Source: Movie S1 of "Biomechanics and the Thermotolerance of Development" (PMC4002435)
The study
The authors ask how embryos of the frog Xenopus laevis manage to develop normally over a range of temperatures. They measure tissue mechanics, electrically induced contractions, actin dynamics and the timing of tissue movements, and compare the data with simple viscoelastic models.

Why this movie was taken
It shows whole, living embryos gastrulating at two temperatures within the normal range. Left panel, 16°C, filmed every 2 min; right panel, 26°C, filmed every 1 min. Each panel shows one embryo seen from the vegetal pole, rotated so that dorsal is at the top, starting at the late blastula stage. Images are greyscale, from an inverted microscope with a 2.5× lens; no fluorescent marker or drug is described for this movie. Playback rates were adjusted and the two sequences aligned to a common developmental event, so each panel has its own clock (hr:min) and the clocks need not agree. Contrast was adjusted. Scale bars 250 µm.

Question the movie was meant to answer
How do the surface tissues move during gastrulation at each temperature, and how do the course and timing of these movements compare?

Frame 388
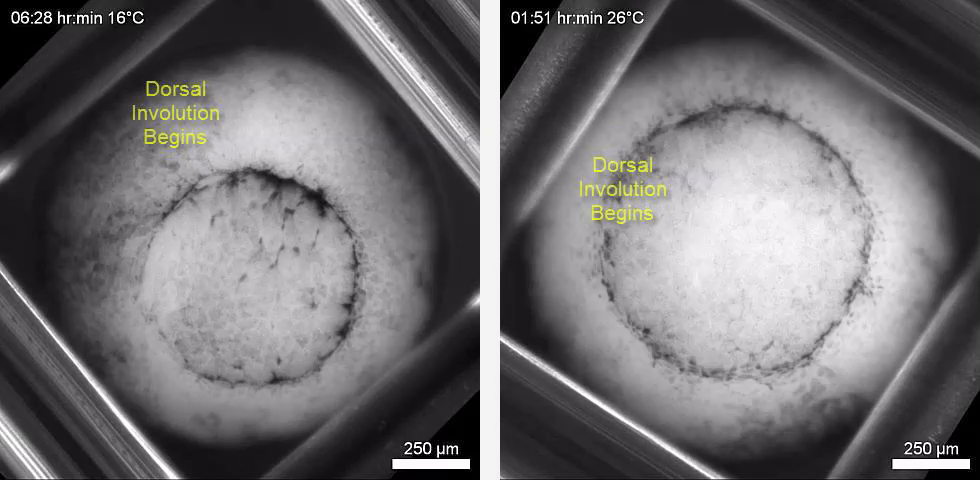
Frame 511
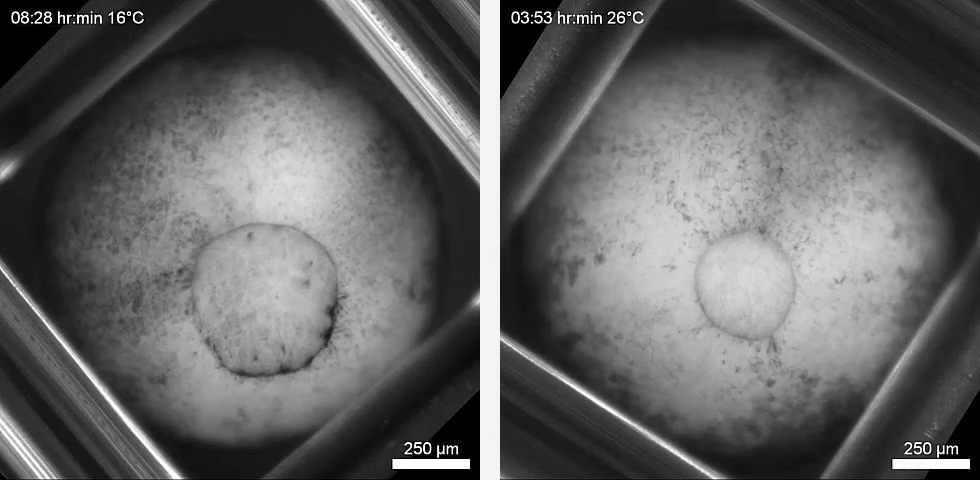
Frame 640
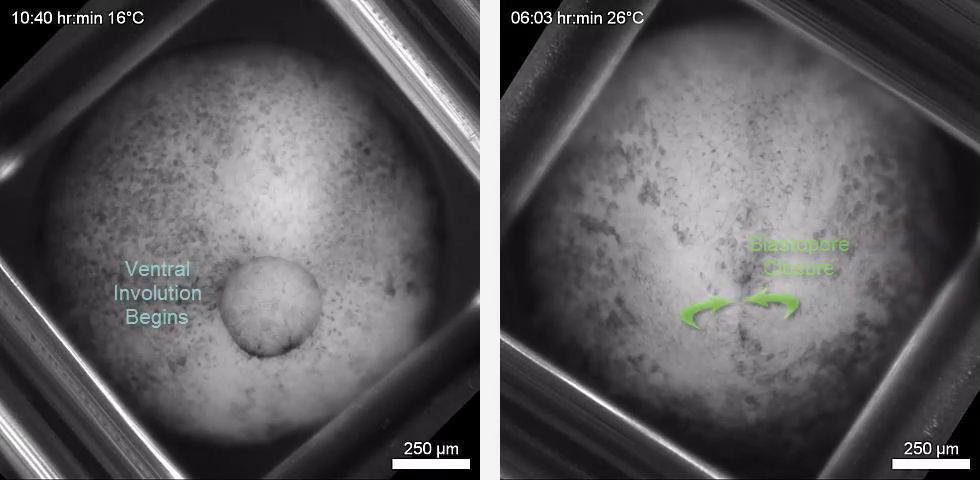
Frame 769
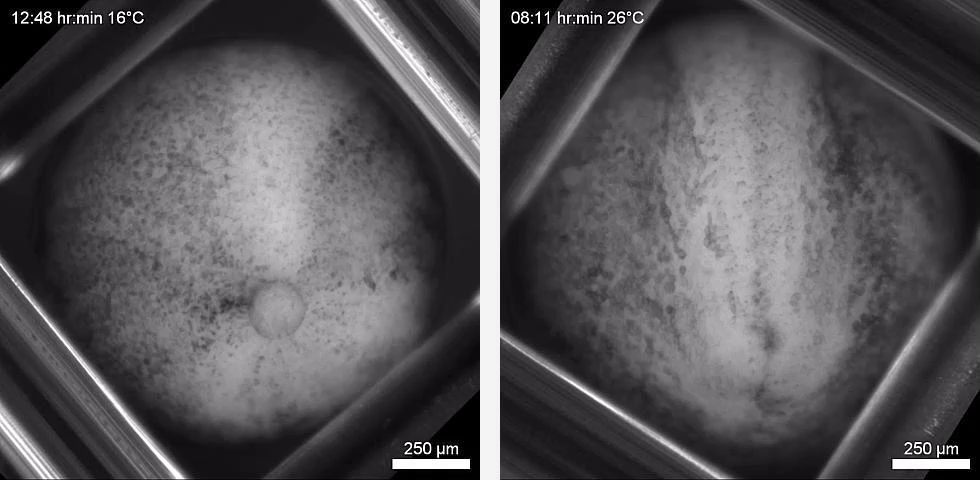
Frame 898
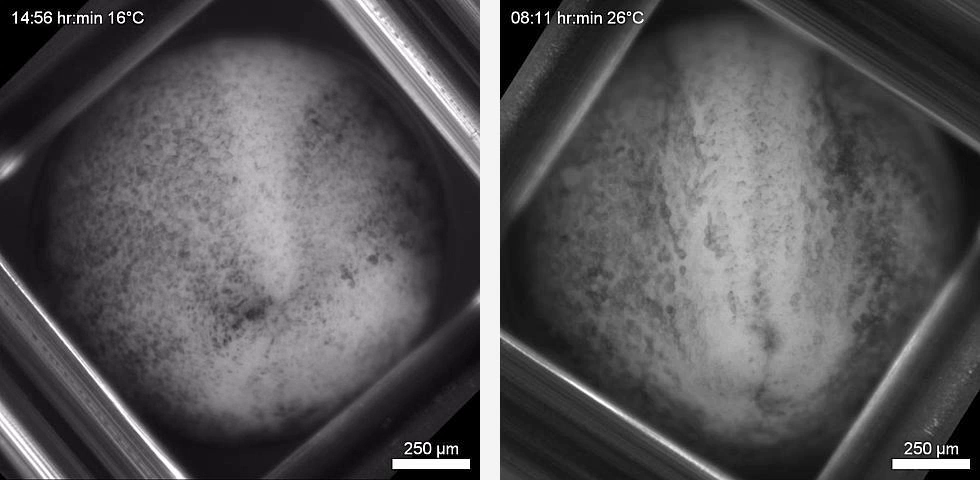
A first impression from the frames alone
Blastopore narrowing scales by about 2.5-fold in both its phases, so delayed ventral involution is the outlier. Seen: diameters in the notes give about 1.8 µm/min at 16°C (690 to 470 µm, 06:28-08:28). The rate then stays near 1 µm/min for over 6 h (470 to 60 µm). The 26°C rim narrows at about 4.4 µm/min (850 to 320 µm), then about 2.7 µm/min in width (320 to 85 µm). Both therefore slow to roughly 0.6 of their first rate, and the warm/cool ratio is about 2.4-2.5 in each phase, while the interval from dorsal to ventral involution differs almost fourfold. Inference: the ring's closing machinery may scale fairly uniformly with temperature while ventral involution follows another, more temperature-sensitive clock. This qualifies the summary's idea of an early/late change in temperature sensitivity. The near-constant cool rate is also notable because the rim shortens severalfold meanwhile. Caveats: the cool embryo looks about 15% smaller, the slowdown occurs at different diameters, and there is one embryo per temperature.

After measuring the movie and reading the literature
Frog blastopore closure and involution scale differently
In one frog embryo at each temperature, warming from 16 to 26°C shortened blastopore closure about 2.5-fold but the back-to-belly spread of in-rolling about 4-fold; the source paper already reports this mismatch, smaller, in 7-8 clutches.

The decisive test, full rim traces in siblings at several temperatures, cannot be run: there is one embryo per temperature, and Movie S2 shows no blastopores.

During frog gastrulation the blastopore ring shrinks over the yolk while surface tissue rolls inward, first dorsally, later ventrally. The first reader proposed that closure scales about 2.5-fold between 16 and 26°C in each of two phases, leaving ventral involution as the outlier.

I traced both rims. The reader's average speeds are right: 1.70 then 1.13 µm/min in the cool embryo; 4.18 then 2.58 (width) in the warm one. One time factor of 2.64, with size and offset free, overlays the curves to 10 µm, so uniform scaling is a fair approximation. It is not exact: equal 100 µm steps from 650 to 150 µm differ 2.9-, 2.7-, 3.4-, 2.7- and 2.1-fold, beyond tracing noise. Only 12% of window choices give about 2.5 in both phases. The phases are not matched events: the cool break precedes ventral involution and is fitted as well by one exponential, whereas the warm break follows it. Embryo variation or viewing angle could explain this unevenness.

The contrast with ventral involution is present in this pair: 248 versus 60 minutes (4.1-fold), against 536 versus 214 for closure (2.5-fold). Other label criteria give 3.8-4.1 and 2.5-2.6, and fading of the dark ventral lip agrees. It is the source paper's own finding: 3.29- and 2.73-fold over 7-8 clutches, stated in the abstract. Its Fig. 2A kymographs match this movie's timings and probably show these embryos (inference).

The pair overstates the effect. The cool embryo's closure-to-progression ratio, 2.16, is typical (2.11±0.27). The warm one's, 3.57, is high for its cohort (2.55±0.29) and near the top of Fig. 2B.

One residue: the cool ring lags most at 450-350 µm, before its ventral lip involutes, while the warm ring has just passed that event. Closing speed might thus be coupled to ventral involution, not independent of it. But the effect varies with axis (4.4 in width, 2.7 in height), and ventralized embryos close at similar rates despite late involution (PMC9064293). I give it 7%.

Verdict: speeds confirmed; uniform scaling only approximate; the mismatch with ventral involution is already published in the source; separate clocks are untested here.

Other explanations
These concern the detail of closure and are not exclusive of the main account.

1. Closure scales by roughly one factor, with ventral involution apart (the reader). For: window means; one-factor overlay at 2.64, 10 µm rms. Against: misfit above tracing noise, step ratios 2.1-3.4, only 12% of window choices give about 2.5 in both phases, unmatched breaks. As an approximation about 35%; as exact two-phase scaling about 5%.

2. Closing speed is partly coupled to ventral involution. For: the largest ratio, 3.4, falls at 450-350 µm, before the cool ventral lip involutes and just after the warm one does. Against: 1 pair, post hoc, 4.4 by width but 2.7 by height; ventralized embryos close at similar rates despite involution delayed 3-4 h. About 10%.

3. Embryo variation, size or viewing tilt makes the uneven ratios. For: wide individual spread in Fig. 2B, off-centre cool blastopore, dependence on axis. Against: none available here. About 55%; it does not explain the paper's significant cohort difference.

4. Clock, splice or display artefact. Largely excluded: frozen parts lie outside the range, label-free lip fading agrees with the labels, timings match Fig. 2A. Under 5%.

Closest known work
Nearest: PMC4002435 (source, opened). Same central conclusion in 7-8 clutches, with rim kymographs. What is left as new is only the phase-resolved rates and uneven step ratios of one pair, which do not establish a new effect.

PMC9064293 (opened): ventralized Xenopus close at similar rates while involution is delayed 3-4 h. The same two processes separate, by embryological manipulation rather than temperature.

PMC8377445 (opened, passages): frog and fly developmental intervals scale differently with temperature; the passages read do not treat blastopore closure.

PMC5896886 (opened, passages): forces of convergent thickening and extension in closure; no temperature comparison in the passages read.

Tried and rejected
- First automatic trace drifted off the small plug after about frame 789 (16°C) and 521 (26°C); redone with re-read centres.
- Shared breakpoints as evidence of two common phases: rejected.
- Size scaling by an assumed 1.10: ratios stay uneven.
- My first verdict that uniform scaling simply fails: softened, because a one-factor overlay fits to 10 µm rms.
- Movie S2 as a test: not informative.
- Searches found no other paper with phase-resolved closure rates against temperature.

